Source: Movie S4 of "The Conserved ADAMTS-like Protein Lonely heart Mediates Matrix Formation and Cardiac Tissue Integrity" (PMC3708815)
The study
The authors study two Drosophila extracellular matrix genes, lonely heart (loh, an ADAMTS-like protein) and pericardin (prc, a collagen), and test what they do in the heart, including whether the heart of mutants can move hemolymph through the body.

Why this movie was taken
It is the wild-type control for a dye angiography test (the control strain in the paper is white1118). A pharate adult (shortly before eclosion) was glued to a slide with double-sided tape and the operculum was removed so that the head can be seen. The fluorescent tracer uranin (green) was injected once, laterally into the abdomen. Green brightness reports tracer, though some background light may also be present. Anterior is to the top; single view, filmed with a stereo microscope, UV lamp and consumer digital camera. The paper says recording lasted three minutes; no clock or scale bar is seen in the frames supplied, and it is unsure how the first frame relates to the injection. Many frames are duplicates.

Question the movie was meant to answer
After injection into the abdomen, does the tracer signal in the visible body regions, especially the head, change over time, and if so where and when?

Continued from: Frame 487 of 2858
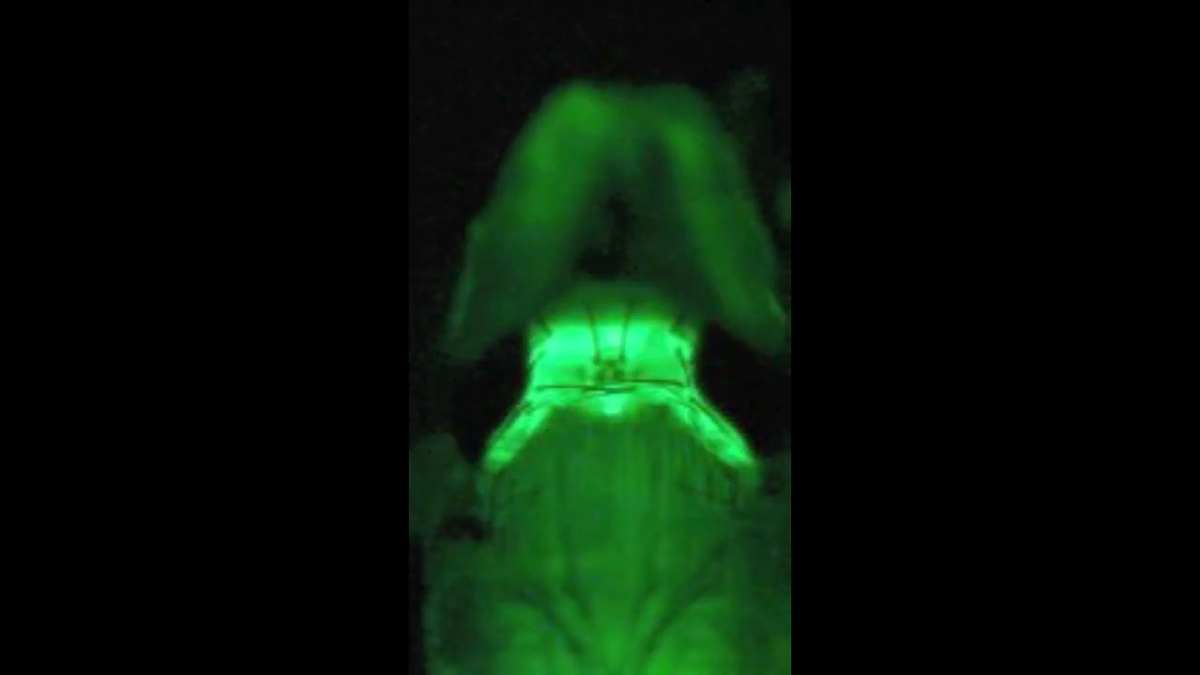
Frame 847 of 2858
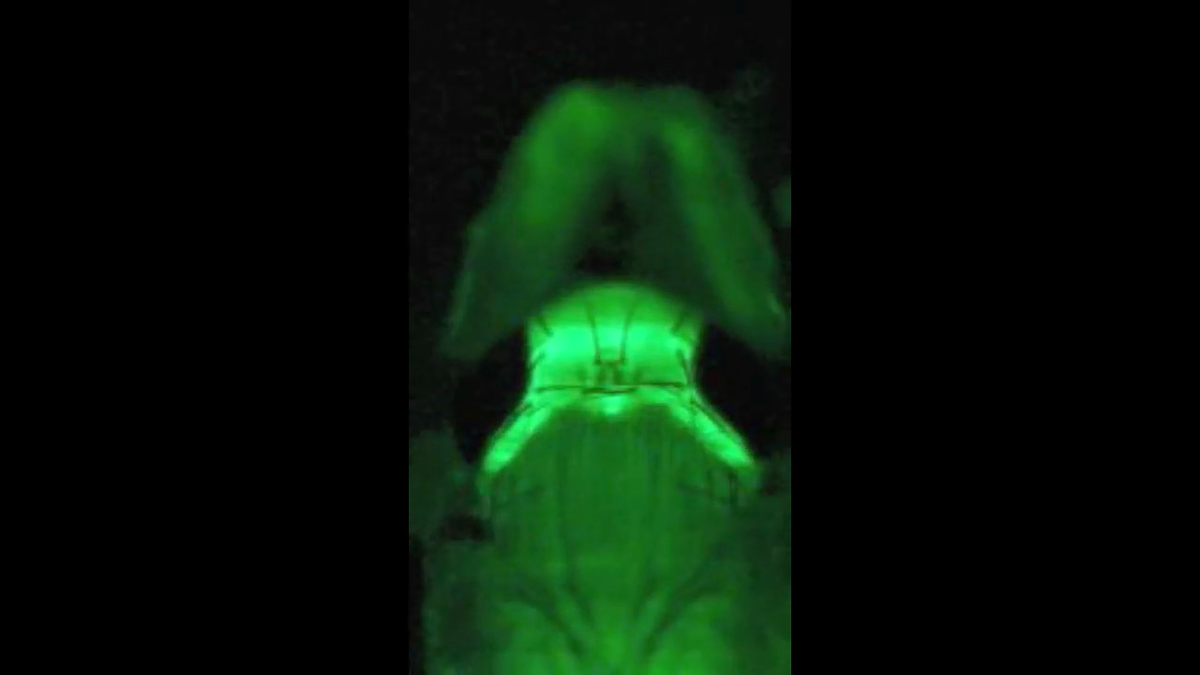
Tracer is now entering the front of the head, while its supply from the thorax stops partway through. A few more pulses cross the thorax in the first seven seconds or so, if three minutes span the movie; the rims behind the eyes and the dim front gain with them. Then no thoracic flash appears for about 15 seconds. During this pause the thorax slowly dims, the neck spot becomes narrower, and the back of the head and the rims lose a few percent.

The front keeps brightening all the same, in several steps, until its rounded margin stands out. With no visible inflow, dye is probably being redistributed forward inside the head, by diffusion over a short distance and perhaps by muscle or air-sac movements that squeeze hemolymph from behind. The former sharp edge therefore marked at least partly a delay in filling; some step remains, so tissue or cuticle may still hide dye there.

The arch is unchanged, so exposure explains neither the frontal gain nor the loss behind it. A heart that rests, or reverses its beat as adult flies are known to do, would produce such a pause, but backward flow is not seen directly.

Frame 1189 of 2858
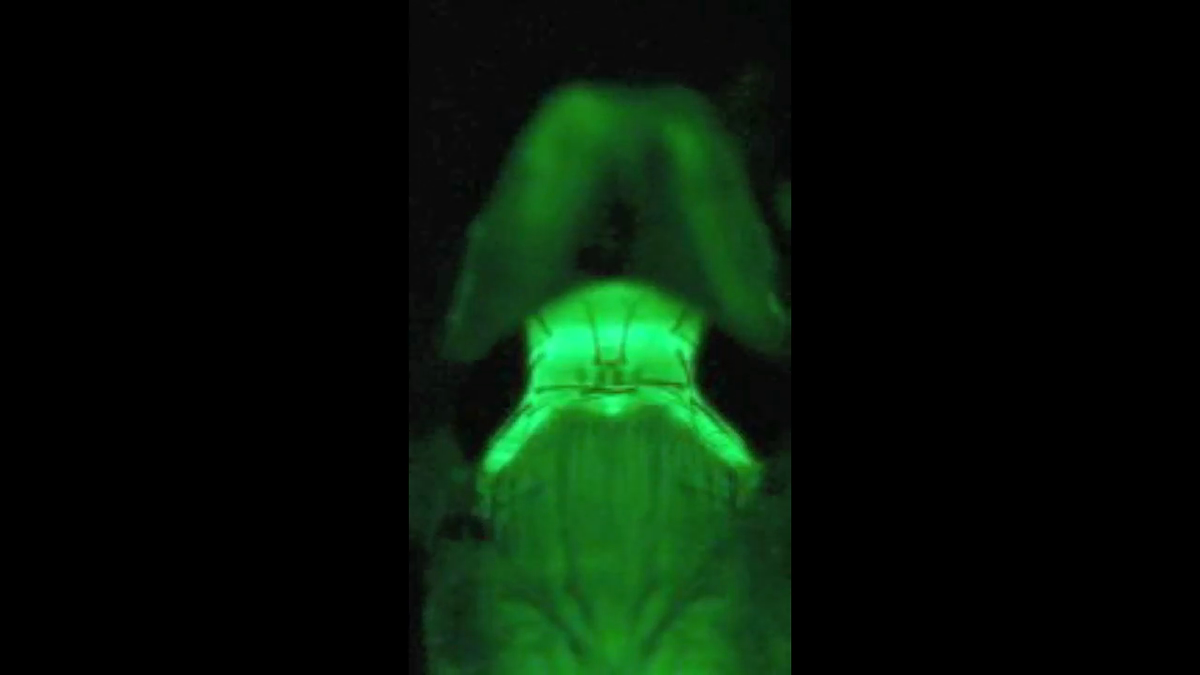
Pulsed delivery to the head resumes, then stops again. From the start of the interval, about seven flashes cross the thorax in two groups over roughly eight seconds, if three minutes span the movie. The head responds: the rims behind the eyes and the back of the head, which had been dimming, recover by about 6 to 10%, the neck spot widens, and the front gains and its margin becomes clearer. The thorax also ends this bout about an eighth brighter than it began. Refilling that coincides with the pulses suggests that the head depends on repeated supply from behind.

No flash appears in the remaining 13 seconds or so. The thorax slowly dims and the head holds or drifts down. Late in this pause, both rims and the back of the head suddenly lose about 4% while the front gains about 5%, with no flash before it. Hemolymph was probably shifted forward within the head, perhaps by muscles, air sacs or the folded ptilinum, rather than delivered.

The arch is steady throughout. Bouts of forward pulses separated by pauses fit a fly heart alternating its beat or resting [heartbeat reversal in flies: PMC2944847], but neither the heart nor backward flow is visible.

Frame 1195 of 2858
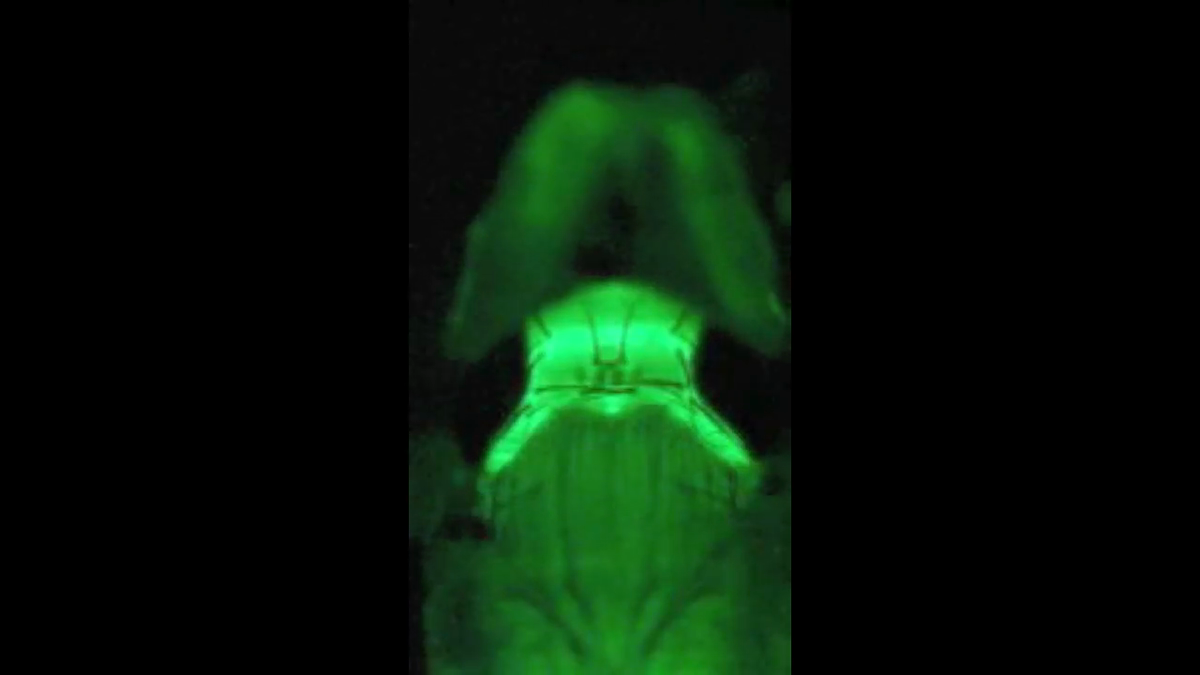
The head suddenly loses signal at its back and sides, so its hemolymph is being moved rather than simply held. Within this short interval the rims behind both eyes dim by about 4 to 6%, and the unsaturated dorsal head, the neck spot and one corner of the front dim by about 2 to 4%. The rest of the front hardly changes. The arch is steady, and the thorax, if anything, gains very slightly, so exposure does not explain the loss.

No flash crosses the thorax toward the head. A movement inside the head is a likely cause: contraction of feeding or frontal muscles, or inflation of air sacs, could thin the layer of dyed hemolymph under the cuticle of the rims. A brief backward draw of hemolymph through the neck is another possibility, and the slight thoracic gain would fit it, but that gain is too small and unstructured to count as a front. The head's bristles stay in place, so the head as a whole did not move.

If three minutes span the movie, this took about 0.4 seconds, much faster than diffusion or gradual washout.

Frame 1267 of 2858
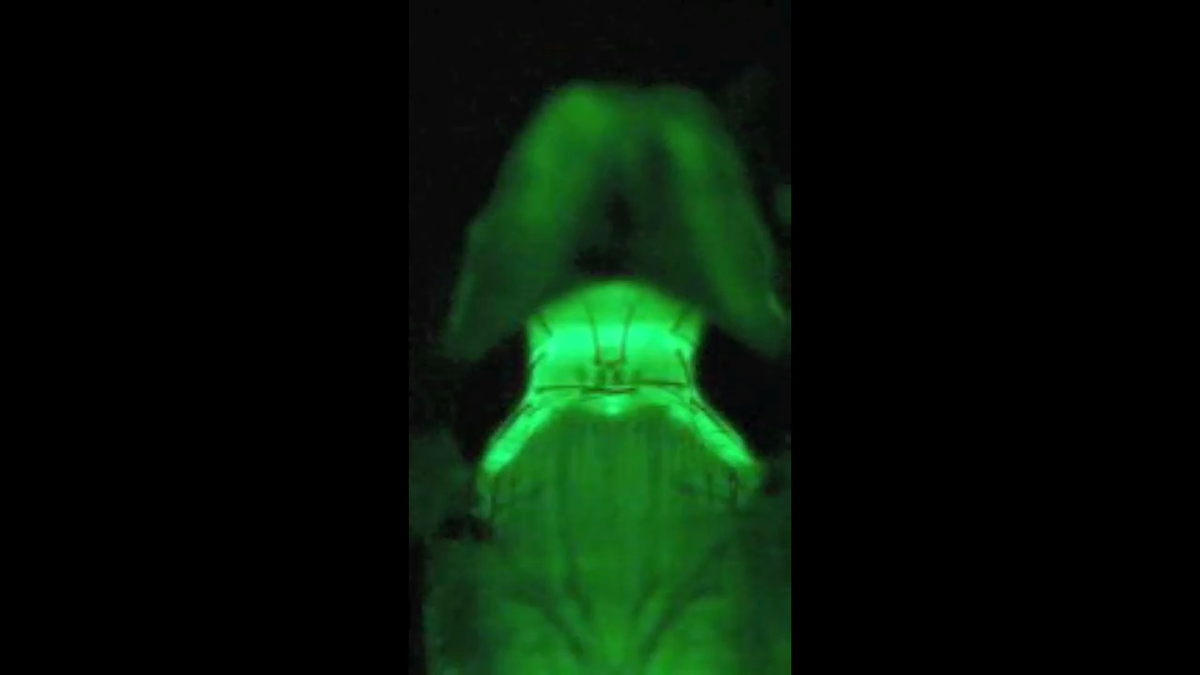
The head's hemolymph spaces slowly recover from their sudden dimming. If three minutes span the movie, this interval took about 4.5 seconds, and over that time the rims behind the eyes regain about 4 to 7%, with a smaller return in the dorsal head and at the dimmed front corner. The rest of the front stays level. The arch is unchanged, so exposure does not explain the recovery.

No flash crosses the thorax, and the thorax itself dims slightly, so the recovery is not a fresh pulse arriving through the aorta. A layer of hemolymph that was squeezed aside and then flowed back, as muscles or air sacs relaxed, would show this quick loss and slow return. Reversed flow that then eased is less likely but not excluded.

No forward pulse has been visible for about 18 seconds on this timescale. The pump may be resting or beating backward, which flies are known to do, yet the head keeps most of its dye, so exchange with the body is slow without forward pulses.

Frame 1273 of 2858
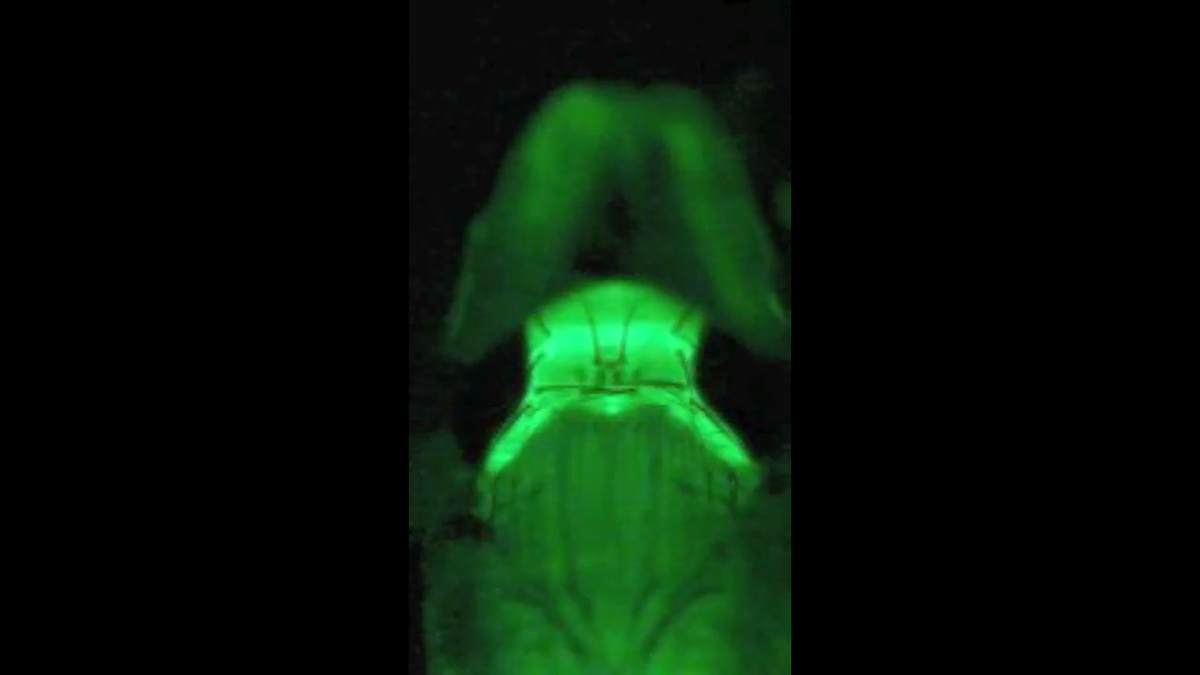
Hemolymph shifts abruptly within the head, from the sides toward the front. In this very short interval the rims behind both eyes dim by about 7 to 9% and the back of the dorsal head by about 2%, while the whole front brightens by about 3%. Loss and gain in neighbouring parts at the same moment, under a steady arch, cannot come from exposure, and no flash crosses the thorax to deliver new dye.

This resembles the sudden dimming near frame 1195, but here the front clearly gains, which supports displacement of fluid inside the head. Feeding-pump or ptilinal muscles, or swelling air sacs, could press hemolymph out of the narrow spaces behind the eyes and forward under the face; which of them acts is a guess. Such movements would also help mix dye into the poorly exchanged front.

If three minutes span the movie, this took about 0.4 seconds. The head's outline and bristles stay in place, so the capsule itself does not move, and the event says nothing about whether the heart is pumping.

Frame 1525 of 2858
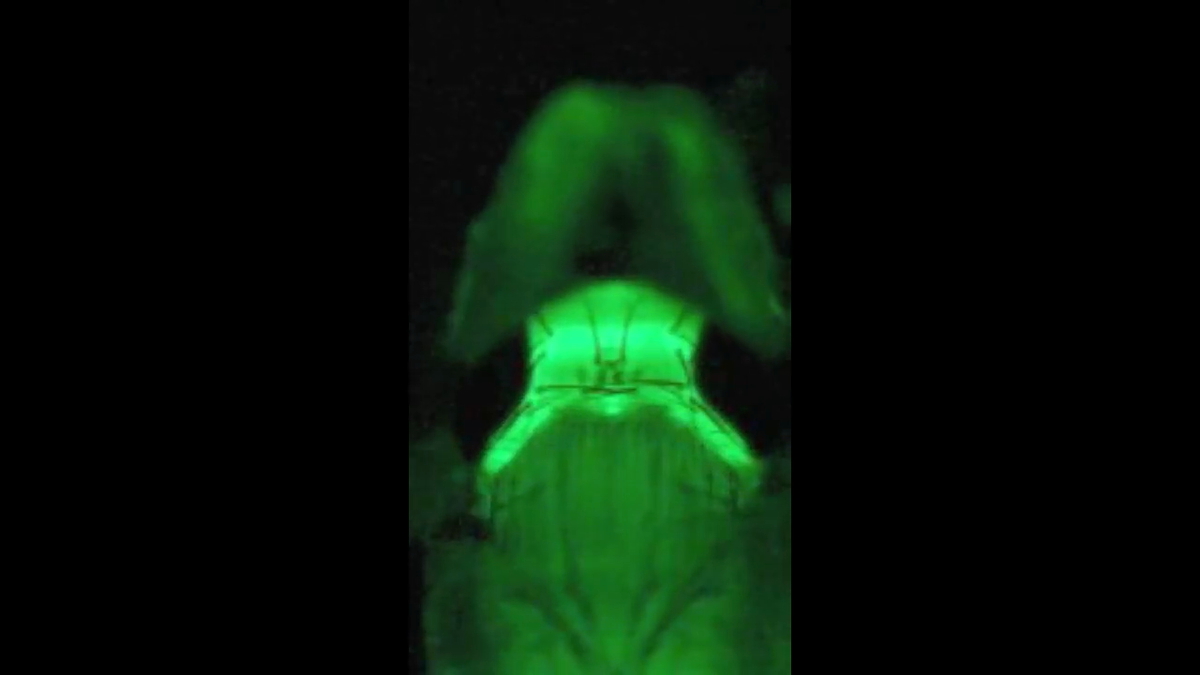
The head's rims refill, and forward pulses return after their long pause. If three minutes span the movie, the rims behind the eyes recover most of their lost signal over the first four seconds, before any flash, so hemolymph is probably flowing back after the shift within the head. The front dims slightly at the same time, as expected if some of that fluid returns from there.

Then a group of small flashes crosses the thorax near its midline, and another follows about five seconds later. The back of the dorsal head rises by about 4% as the first group begins, the neck spot brightens with the flashes, and the thorax gains about 6 to 8%. The front slowly climbs back and slightly beyond its earlier level. These pulses are fainter than the first ones, which is expected now that dye already fills much of the body and each bolus stands out less.

The pause before them lasted about 23 seconds on this timescale. Bouts and pauses of this kind fit a heart that alternates its activity or its beat direction, but the heart is out of view. The remaining edge across the front of the head is probably partly anatomical.

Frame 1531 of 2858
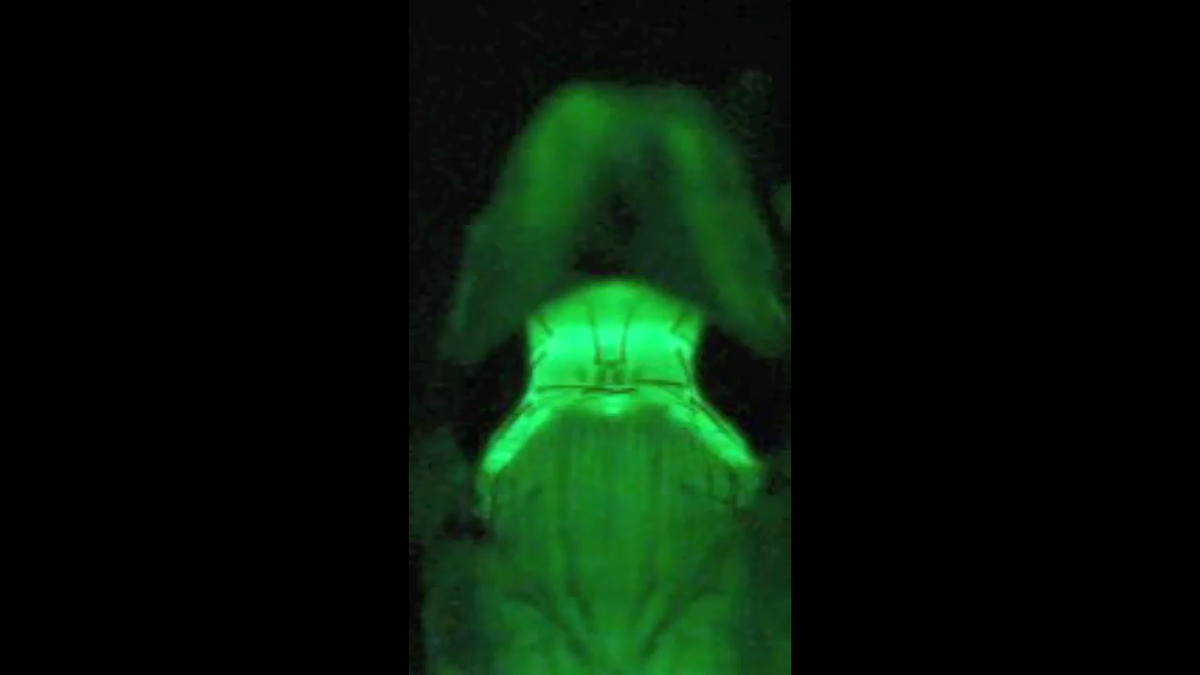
A weak pulse of tracer-laden hemolymph is probably passing forward through the thorax. The thorax brightens by a few percent around its midline, and the neck spot and the back of the dorsal head gain about 2% with it. The rims behind the eyes and the front of the head do not change.

The glow has the same place and shape as the earlier flashes that came with steps of filling in the head, though it is much fainter against the brighter thorax. A refresh of the video compression may sharpen detail at this moment, including the shoulder bristles and the probable ocelli, but other such refreshes bring no midline glow, so it is not the likely cause. The small response in the head fits spaces whose hemolymph already carries nearly as much dye as the hemolymph arriving.

If three minutes span the movie, this took about 0.4 seconds. It supports continued intermittent pumping, with modest confidence because the pulse is small.

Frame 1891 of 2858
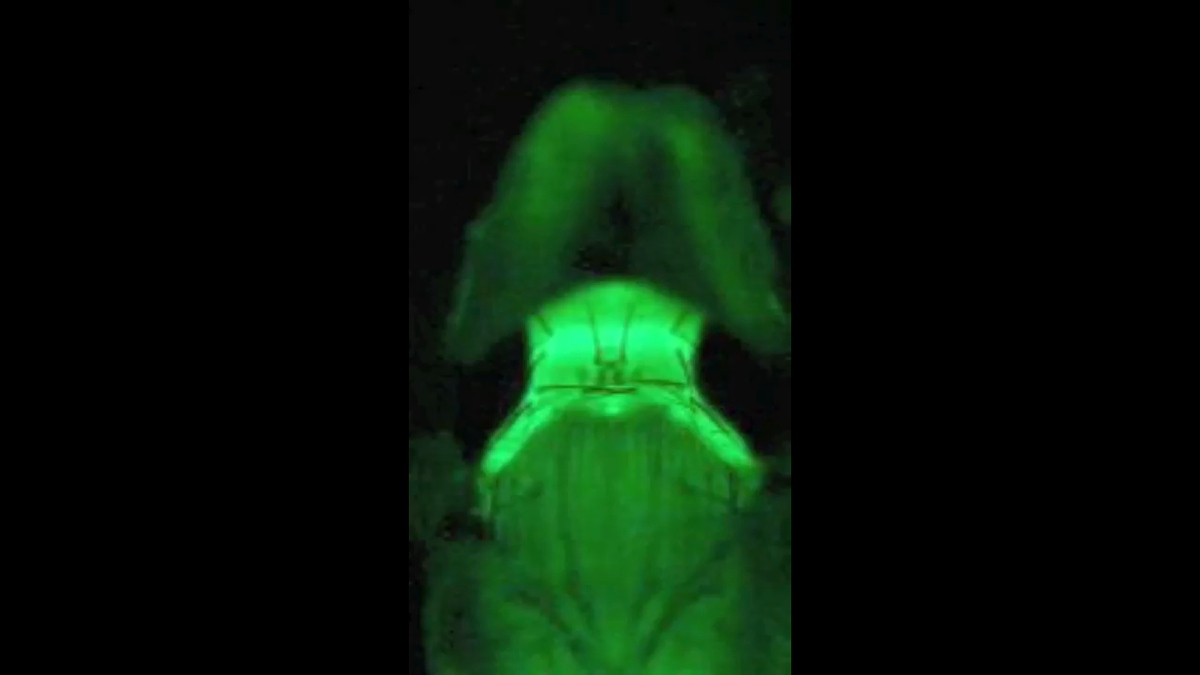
The heart has probably produced another short bout of forward pulses. For about the first nine seconds, if three minutes span the movie, no flash appears and the thorax drifts down slightly. Then about five small flashes cross the thorax near its midline within roughly three seconds, and the front of the thorax gains about 8%. The neck spot and the front of the head gain about 3 to 4% with them, so the front is still taking in a little dye. Afterward the thorax slowly loses about a third or more of its gain, and the head stays nearly level.

The rims behind the eyes do not follow: they drift down by about 2% over the interval. Dye may be leaving those spaces about as fast as it arrives, or slightly faster, although fading of the dye under the lamp could contribute.

In an open circulation, hemolymph leaving the head should percolate back through the thorax. The thoracic signal that stays after each bout may include such return flow, but dye carried forward from the abdomen would look the same. The arch is steady, so exposure does not explain these changes.

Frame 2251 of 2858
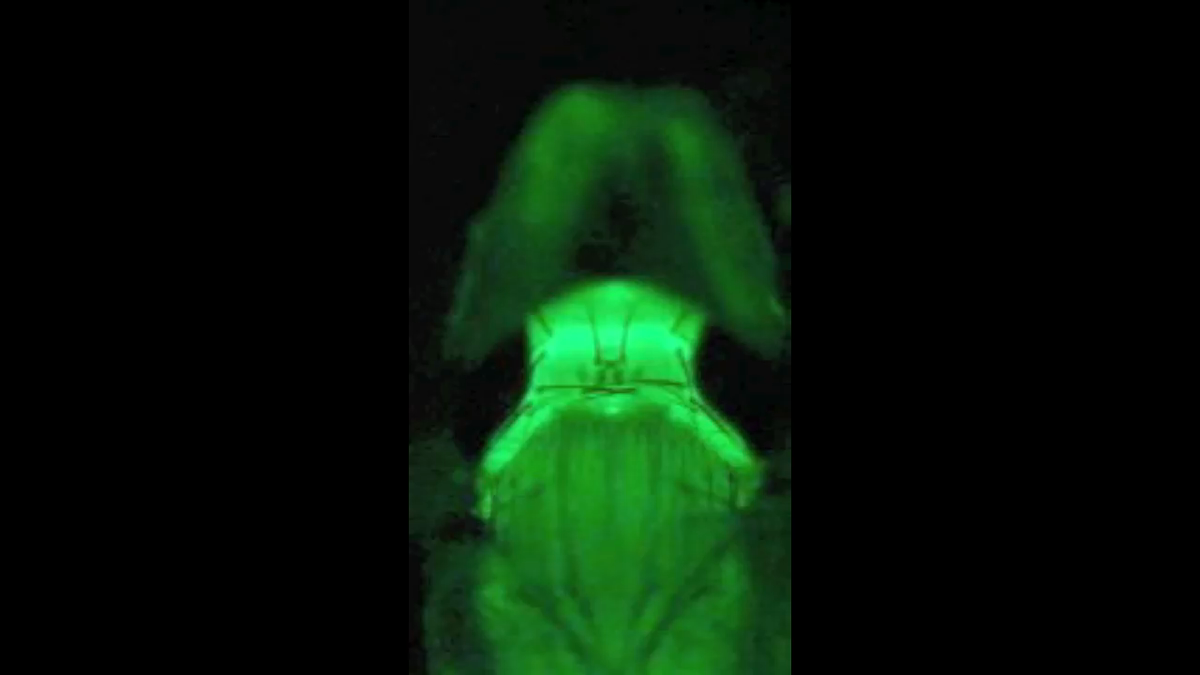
The thorax takes up tracer during a long run of small forward pulses. At first nothing flashes, and the rims behind the eyes lose about 4%. Then, over roughly 12 seconds if three minutes span the movie, the thorax rises in a series of small steps near its midline, ending about 15% brighter in its central stripes and about 10% brighter in the shoulders and patches toward the rear. The front of the head gains about 5% and the neck spot and the back of the dorsal head a little. After the run ends, the thorax dims very slightly but keeps most of its gain.

The arch does not brighten, so exposure does not explain this. Hemolymph is probably carrying dye both along the aorta and into the narrow spaces around the flight muscles and under the cuticle. The gain is broader than a bolus and reaches the sides, so return flow from the head or dye seeping forward from the abdomen probably contributes; no front shows which.

The rims recover only partly and end about 3% below where they began. Some dye may therefore be leaving the head as the thorax gains, although dye fading under the lamp could add to the loss.

